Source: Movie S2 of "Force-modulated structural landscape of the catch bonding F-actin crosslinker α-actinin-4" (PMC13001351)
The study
The authors use cryo-EM, binding assays and simulations to examine how purified human ACTN4 binds actin filaments, and build an assay in which myosin motors act on filaments on cryo-EM grids.

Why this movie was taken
It is part of the calibration of that assay, here with no ACTN4. There are no cells. Human myosin Va-GFP motors are anchored through an anti-GFP nanobody-fibrinogen conjugate to a holey carbon film (nominal holes 4 µm wide, 2 µm spacing; the round dark areas), and actin filaments (chicken skeletal muscle actin) are added. Only the F-actin channel is shown, in greyscale: Alexa Fluor 568 phalloidin, brighter where there is more filament. Time-lapse epifluorescence. Two panels side by side: left, −ATP (motor preparation treated with apyrase, which removes nucleotide); right, +ATP (2 mM ATP, the motor's fuel). The printed clock runs from 0 to 240 s, apparently about 1 s per image. Scale bars 5 µm.

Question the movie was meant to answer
How do actin filaments behave on the film and over the holes in each condition, and does this differ with and without ATP?

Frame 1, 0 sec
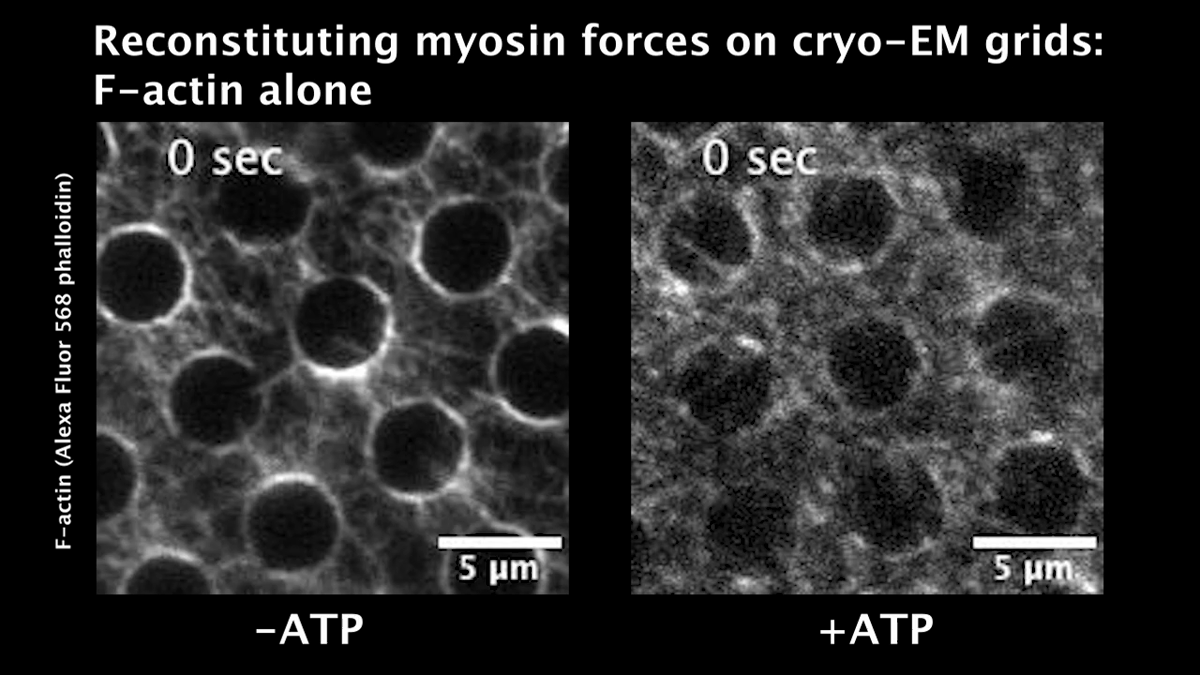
This is a stripped-down actomyosin system: actin filaments lying on a carpet of myosin Va motors, with no crosslinker to tie filament to filament. Myosin Va is a processive motor that normally walks toward a filament's barbed end. Anchored to carbon by its GFP tag, it should instead push the filament along, pointed end first. Its grip depends on nucleotide: without any, the heads lock onto actin in rigor, while ATP lets them release, rebind and stroke repeatedly. The holes have no film to hold motors, so any filament there must be suspended from its edges, where motors could pull on it. The experiment asks whether ATP turns static tethering into movement and force.

At the start, actin has bound the film in both conditions. Without ATP, filaments form a resolvable mesh between holes and gather in strong rims around them, as expected of rigor capture; filaments probably bend along the edges or collect there. A few faint strands cross the openings. With ATP, actin looks more diffuse and the rims are patchier, with short bright clusters and a faint strand spanning one hole. Gliding during the exposure could blur filaments this way, but sparser actin or a noisier image could too, and one frame cannot show motion.

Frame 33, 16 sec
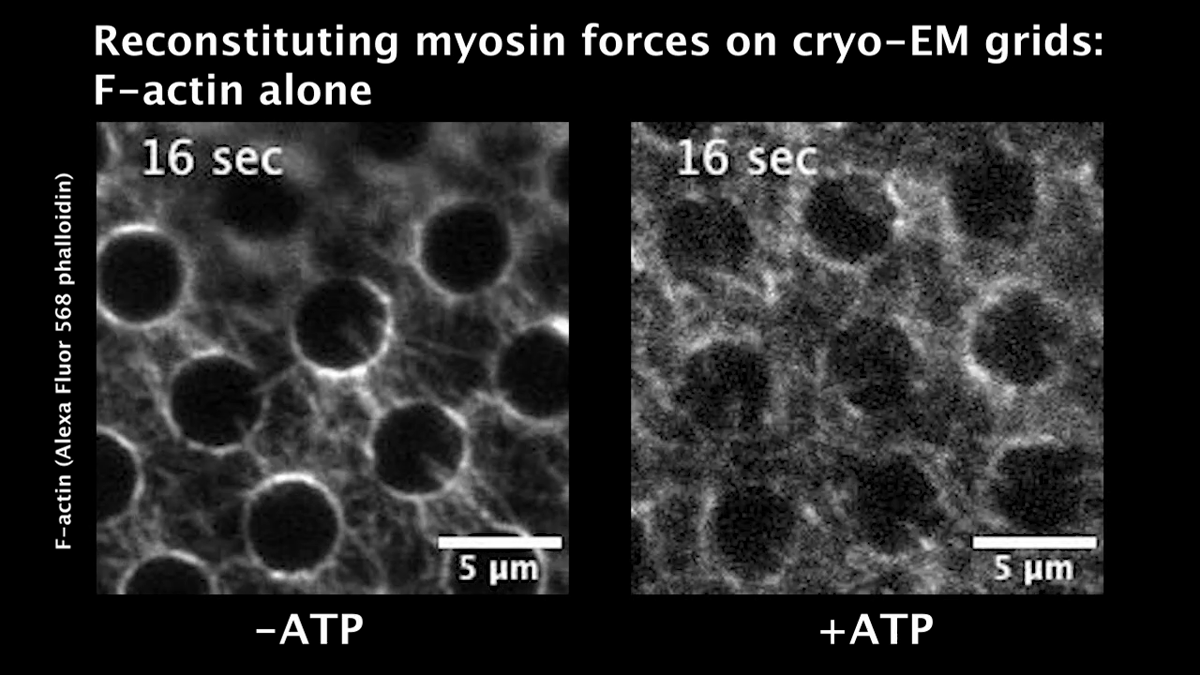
With ATP, the motors keep rearranging the actin, whereas rigor heads without ATP hold the network nearly fixed. In the ATP condition, the strand spanning one hole is gone within about 2 s, and the bright cluster beside that hole disperses over roughly 10 s. Meanwhile, actin builds into a strong arc around another hole's rim. Repeated release and power strokes probably slide filaments across the film and along the edges. Myosin Va moves actin at a few tenths of a µm per second in other assays, enough to cross a hole spacing in this interval. This supports gliding as one cause of the diffuse look, although single filaments cannot be followed reliably here. Actin remains spread over the film, with no sign of collective contraction.

Without ATP, the mesh, rims and a strand linking two holes keep their places. Only faint segments inside the openings shift, probably thermal bending of filaments held at their edges. The softening at the top looks like defocus, not actin loss.

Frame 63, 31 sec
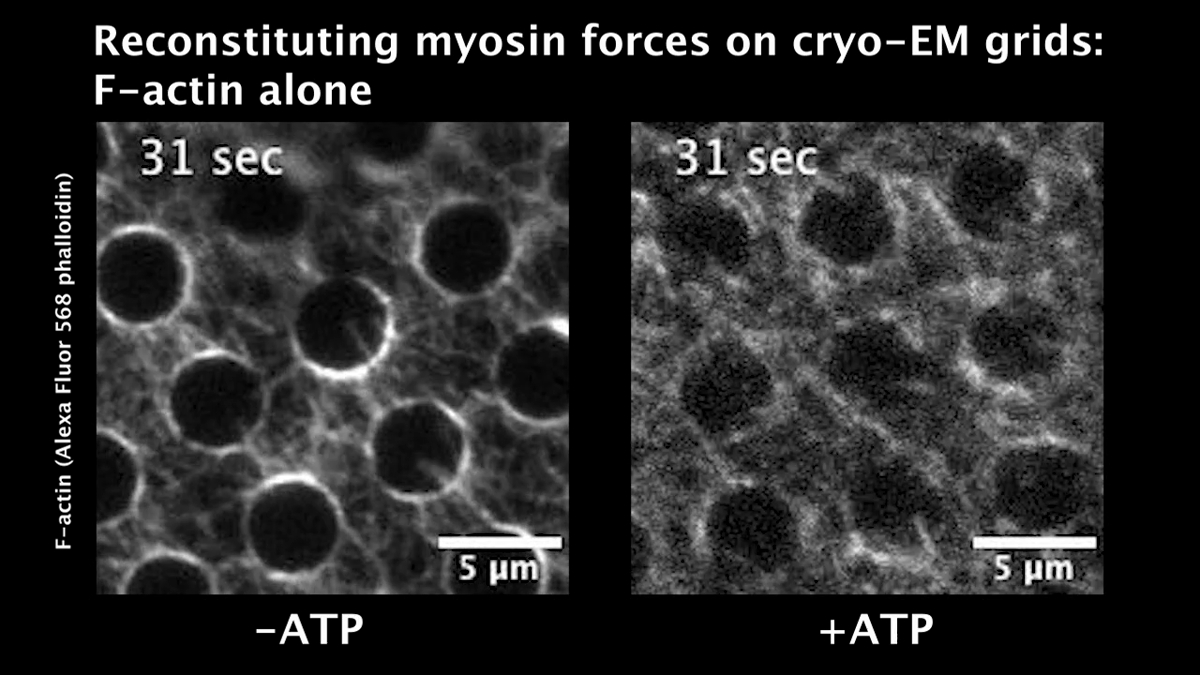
With ATP, the motors keep redistributing actin and briefly align it into longer strands, still without drawing it into one contracting mass. A short streak beside the central hole at about 26 s becomes a strand roughly 6-7 µm long by 28 s, running between holes and persisting to 31 s. Neither polymerisation nor one filament gliding at typical myosin Va speeds readily explains this. More likely, several sliding filaments line up; in another assay myosin V alone, given ATP, gathered filaments into bundles (PMC7588232). Capture of a loose filament along its length is also possible. A new strand crosses the upper-left hole at about 20-21 s, close to where one was lost at the start, then is gone, so bridging recurs but does not last. Meanwhile, the strong arc around the right-hand hole breaks up, leaving mainly its lower-left part, so rim accumulation is reversible, as expected if ATP lets heads release.

Without ATP, the main mesh and rims stay put, consistent with rigor. Mesh sharpens at the top, supporting the earlier defocus reading. The strand linking two holes fades late, but focus shifts at the same time, so detachment is uncertain.

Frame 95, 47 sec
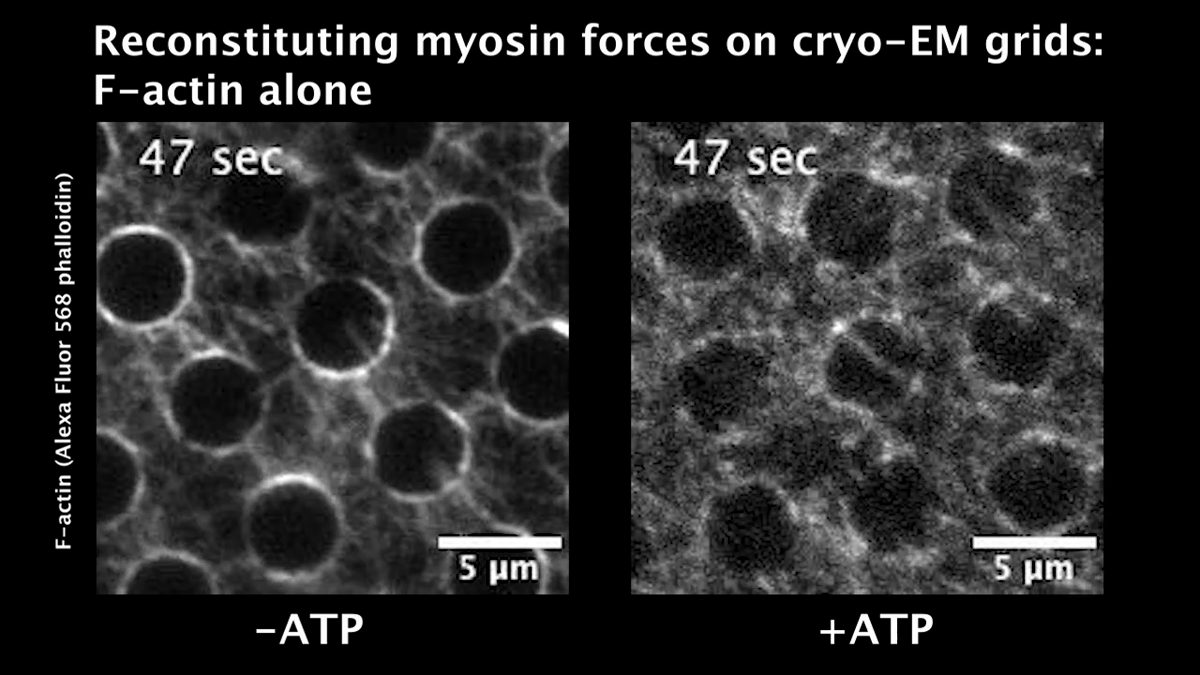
With ATP, the motors keep turning the network over, yet actin can still be held across a motor-free opening. An end reaches into the central hole from its right edge at about 36-37 s and spans it by 38-39 s. The span is not fixed: it is interrupted at 42 s, bowed or kinked at 43-45 s and displaced by up to about 0.7 µm, then straight and more distinct from 46 s, with bright actin at the rim near its ends. Motors on opposite edges may have taken up slack, though more filaments joining or a sharper focus would look similar. Straightness alone does not prove pulling, because phalloidin-stabilised actin is stiff enough to look nearly straight over about 4 µm. A fainter strand crosses the upper-right hole at 47 s.

Elsewhere, the long strand between holes stays continuous to about 35 s and then breaks up, and the right-hand rim arc briefly lengthens around 36 s, then weakens. Without crosslinkers, these alignments remain temporary.

Without ATP, the mesh and rims stay fixed. The strand linking two holes is visible again in the same place, so its earlier fading was probably defocus rather than detachment, consistent with rigor binding.

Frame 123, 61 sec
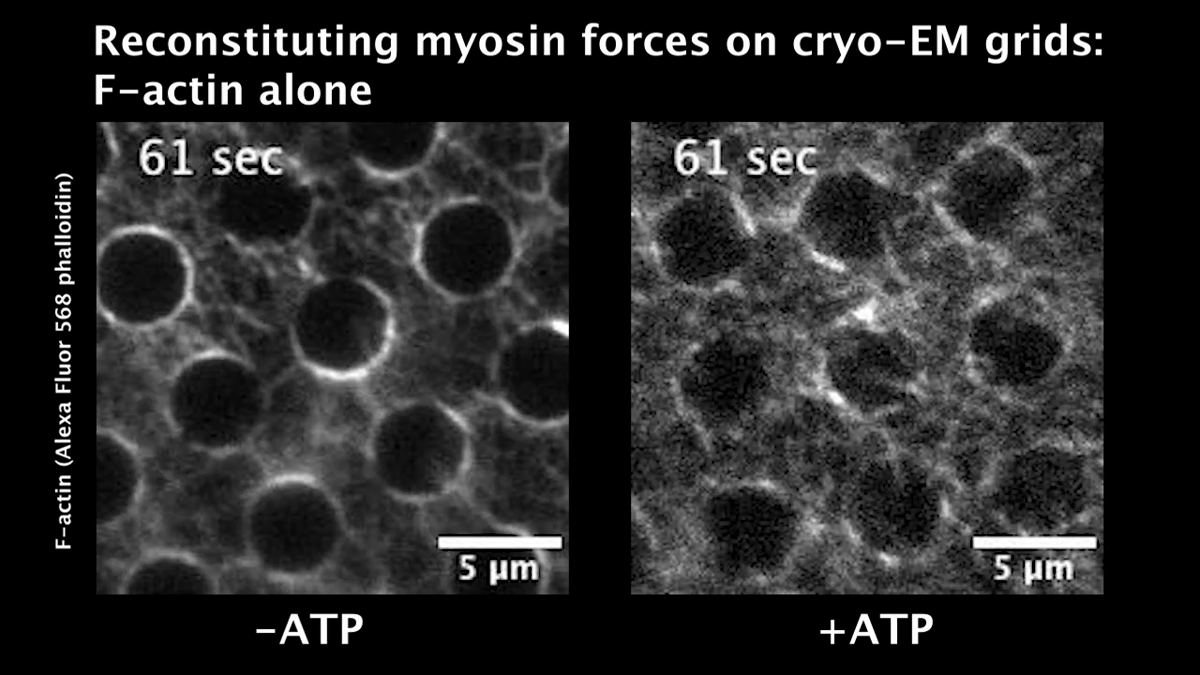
With ATP, the motors hold actin across an opening only temporarily. The strand over the central hole frays at 48-50 s, when fainter strands appear beside it, and is no longer distinct at 51 s, about 12 s after it first crossed. Several filaments had therefore probably shared the span. One end may have slid off its motors, though breakage or movement out of focus would look similar. Its loss weakens the case for stable tension. Bridging resumes faintly: a strand crosses the same hole at a similar angle by 56-57 s, and another end reaches in from the right by 61 s.

Actin also concentrates at hole edges. Short, bright segments form along the edges of the upper holes, and several persist from about 54-56 s to 61 s. A compact cluster brightens above the central hole by 61 s, with another at its lower-left rim. Gliding filaments probably run along or stall at edges and overlap there, with actin still spread across the film.

Without ATP, the rims and upper mesh keep their positions, while the lower mesh loses detail to focus. The short segment inside the central hole keeps its rim attachment but its free end swings from second to second, so its faint moments reflect thermal motion, not detachment.

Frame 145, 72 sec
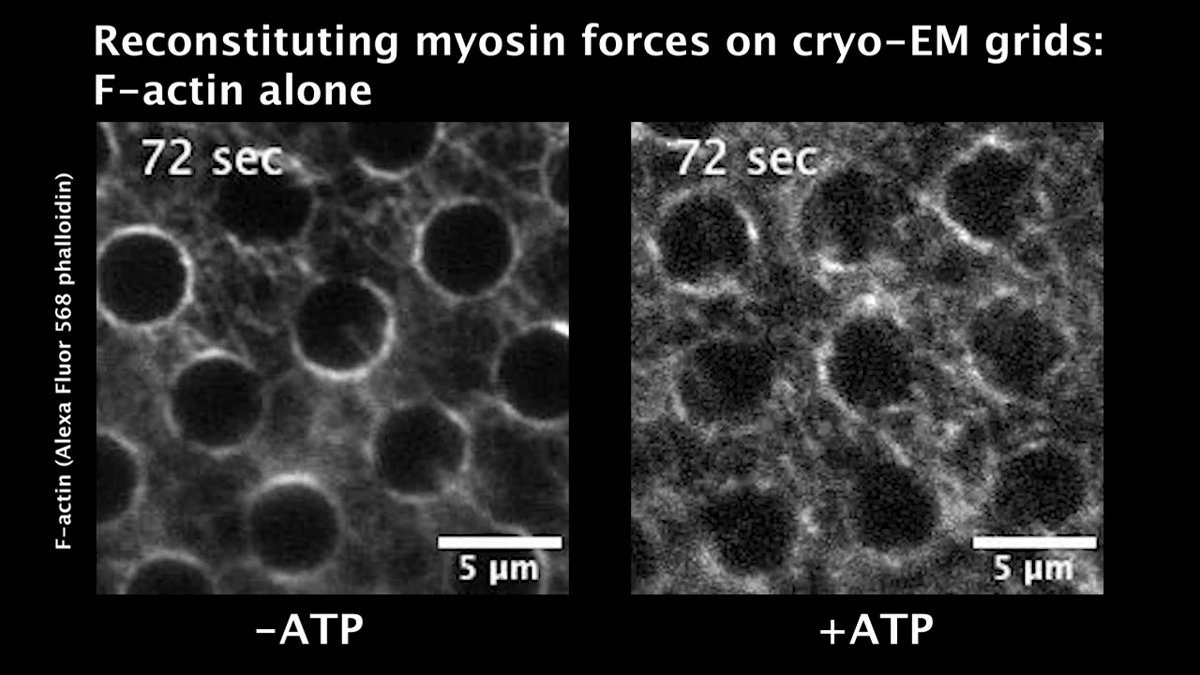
With ATP, the motors convert compact actin clusters into longer alignments along the edges, so these clusters were not stalled for good. The cluster above the central hole spreads into a diffuse patch within about 2-3 s, while the one at the lower-left rim disperses. By 66 s actin lines the top and left of that hole. The left arc persists to 72 s, and by 70 s a strand continues from it across the film toward the hole below. Filaments probably glide along the edge and then onto the film, although new filaments captured there would look similar. A faint segment reaching into the central hole is lost by about 70 s, perhaps a free end drawn back or swung out of focus. Actin still shows no collective contraction.

Without ATP, the rims and upper mesh hold their places. The segment inside the central hole keeps swinging about its rim attachment, in view in one second and blurred in the next, as expected for a filament gripped in rigor at the edge with its other end free.

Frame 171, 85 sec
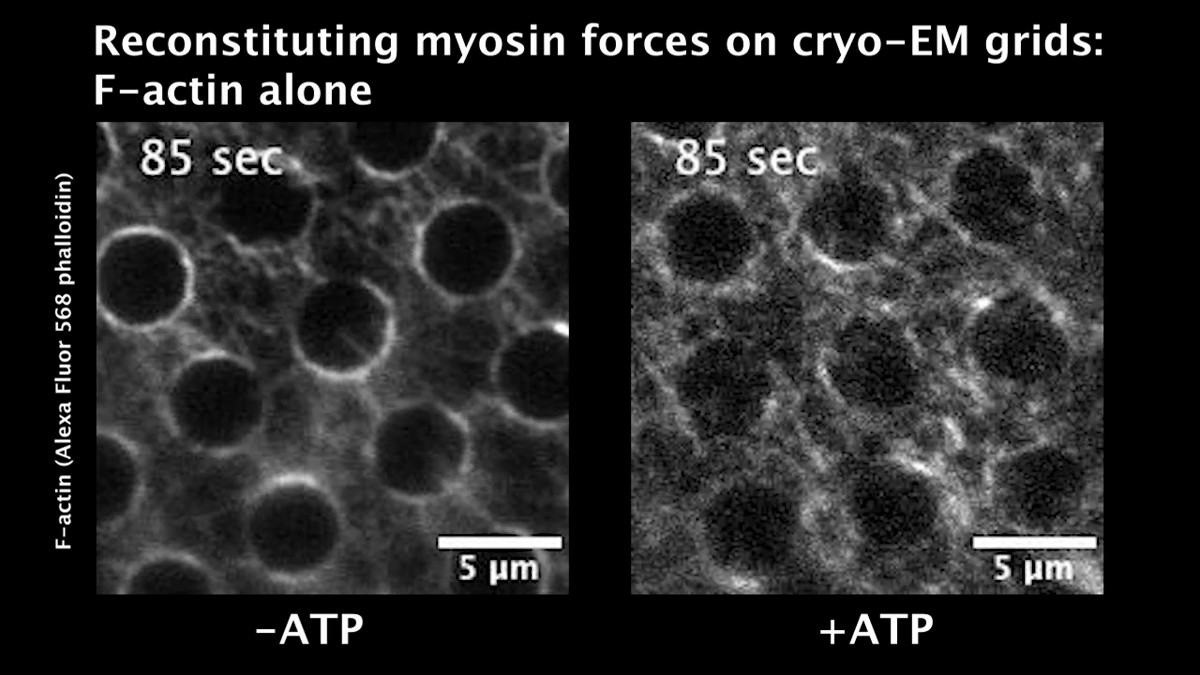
With ATP, filaments both run along hole edges and leave them. Actin that curved around the lower-left edge of the upper-right hole at 72-74 s becomes a straighter strand by 76-80 s, continuing past the rim across the film before fading. This fits filaments gliding off at a tangent, their stiffness resisting further bending, although newly captured filaments could add to it. The strand from the central hole toward the hole below breaks up by about 78-80 s, leaving short, bright segments on the film; dispersal of overlapping filaments or fragmentation could both explain this.

Not all edge actin turns over equally fast. The central hole's left edge stays lined with actin throughout this interval, even after its strand onto the film is lost. A bright segment at the lower edge of the upper-middle hole also persists and extends into an arc by 85 s. Filaments may stall at such sites or be replaced as they leave. Meanwhile, a strand skirting the upper-middle hole's right side lasts only from about 78 to 83 s.

Without ATP, the rims and upper mesh stay in place, and the segment inside the central hole keeps its edge attachment, consistent with continued rigor anchoring.

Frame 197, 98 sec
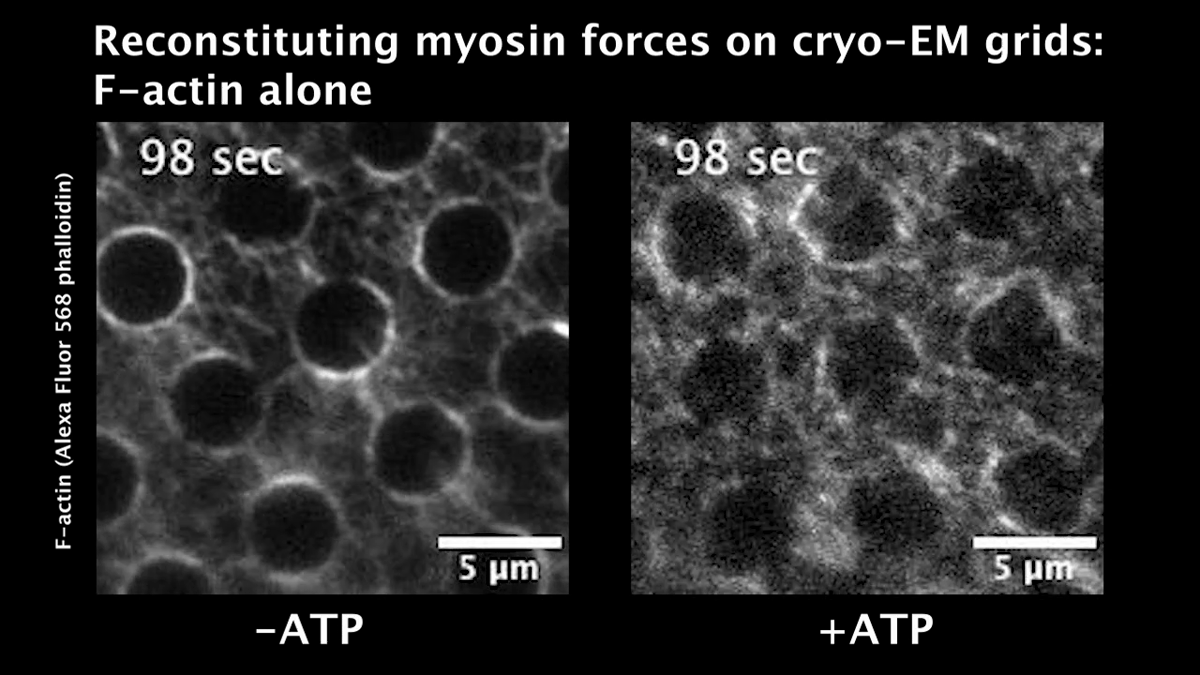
With ATP, the motors probably carry actin around a hole's edge, so the persistent segment under the upper-middle hole was not permanently stalled. Its arc lengthens by 87-91 s while its brightest part stays below the hole, and at 93 s a thin tail runs off nearly straight onto the film. Between about 90 and 97 s the brightest actin shifts up to the left side as the lower arc thins, then toward the upper left by 98 s. That is roughly 2.4 µm in 6-7 s, close to 0.4 µm/s and near the 0.5 µm/s reported for unloaded myosin V (PMC7211485), although filaments leaving below and arriving above could look similar. The actin bends at a corner between straighter stretches, perhaps because stiff filaments are held at only a few edge contacts.

The central hole's left edge is still lined, its actin straightening from a curved arc into a short upright segment by 96-98 s, while a new arc builds on the upper-left hole. A cluster on the film near the lower-middle hole brightens by 91-96 s, then spreads, again without collective contraction.

Without ATP, the rims and upper mesh hold still, and the segment inside the central hole keeps swinging about the same attachment.

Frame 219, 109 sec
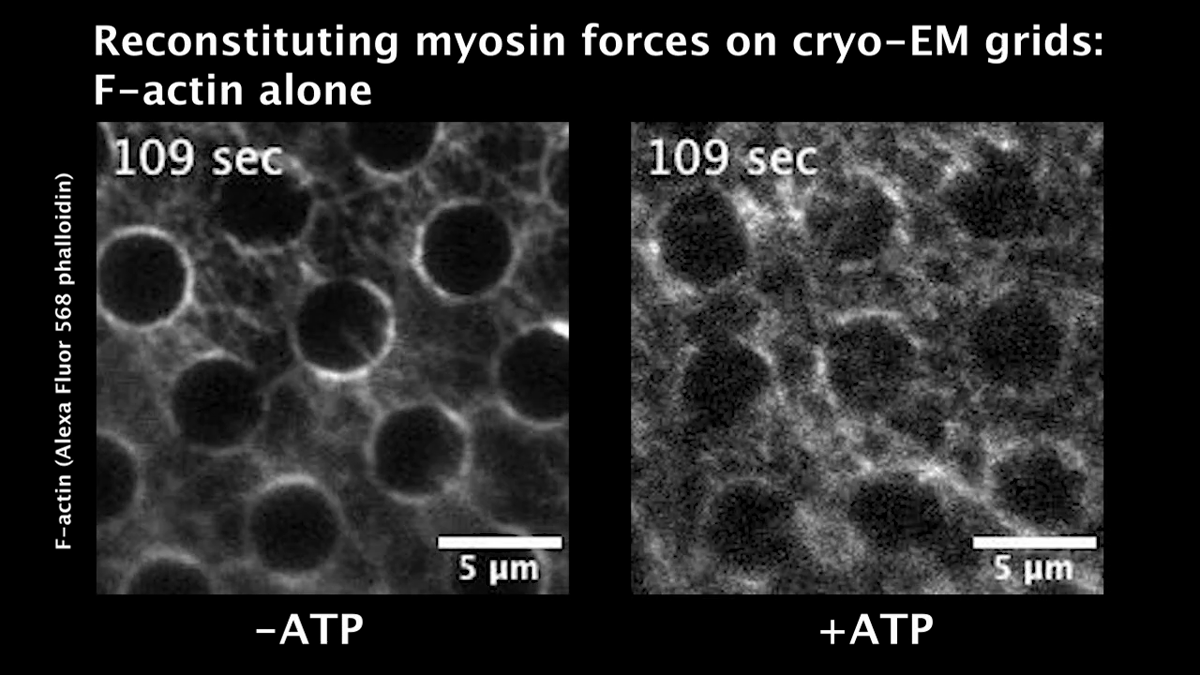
With ATP, the motors probably slide actin along the rim of the central hole. A short arc at its upper right holds through about 103 s, then shifts counterclockwise to the top by 109 s, roughly 2.2 µm in 6 s. This pace fits myosin Va gliding and the earlier rim movement, though loss at one end with new capture at the other could mimic it. The upright segment on the hole's left grows a tail onto the film by 103-107 s, which has faded by 109 s.

Actin also spreads over an opening. From about 98 s it reaches into the upper-middle hole from the upper left, and by 108 s only about half of the opening remains clear, behind a nearly straight boundary. Filaments probably bridge this hole as chords from edge to edge, although some blur may add to it. The same hole loses most of its lower arc.

The cluster beside the lower-middle hole, brightest near 100 s, gives way by 103-105 s to a nearly straight strand about 7 µm long, running past the lower-right hole and still present at 109 s. Overlapping filaments have probably slid into alignment. The right-hand hole loses its upper arc, without collective contraction.

Without ATP, rims and upper mesh stay fixed, consistent with rigor.

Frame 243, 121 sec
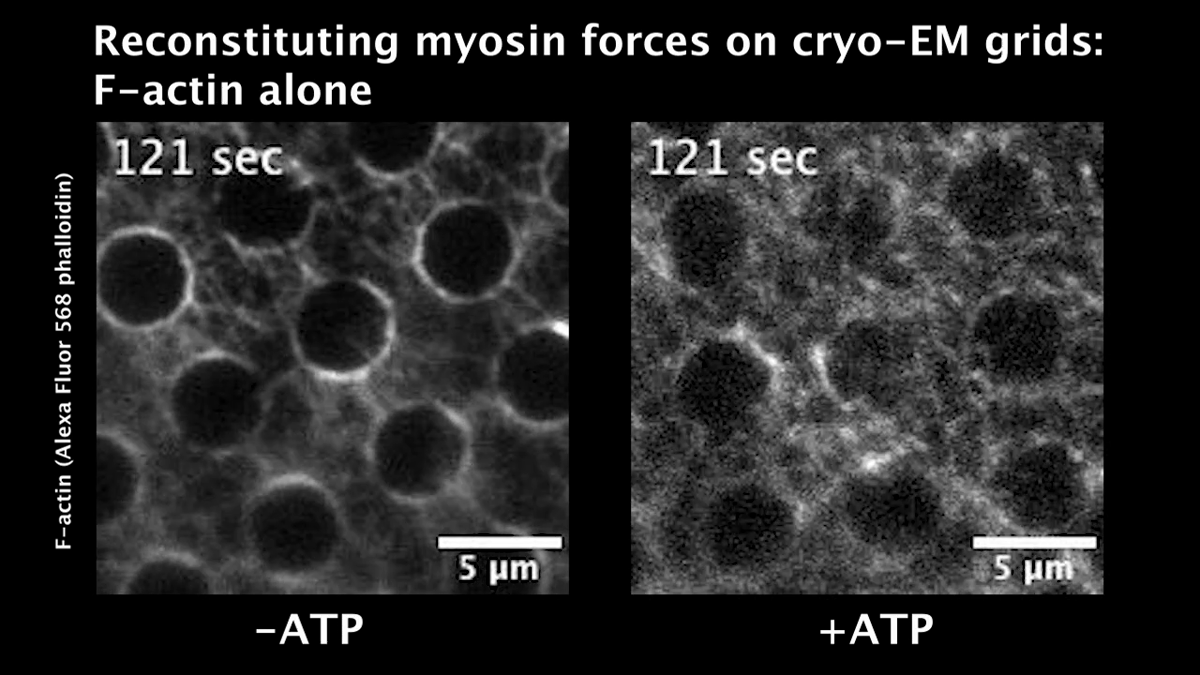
With ATP, the motors again shift where edge actin collects, and some edge sites stay occupied much longer than others. Actin along the upper right of the hole left of the centre brightens and lengthens from about 113 s into an arc by 121 s. Facing it, the central hole's left edge has been lined almost continuously since about 64 s, and its segment curves further along the lower-left rim by 121 s. A filament gliding freely at myosin Va speeds should have left long ago, so this site probably holds stalled filaments or is resupplied as others leave.

The central hole's top arc instead shortens from 115 s and fades by 121 s, so its earlier counterclockwise shift does not clearly continue. Thin, bent strands cross this hole's opening at about 112 s and again at 116-120 s, each for only a few seconds; their bends suggest slack rather than steady tension. The cluster between the two upper-left holes disperses by about 115 s. The long strand toward the lower-right hole weakens, leaving a short, bright segment above the lower-middle hole.

Without ATP, rims and upper mesh remain fixed, consistent with rigor.

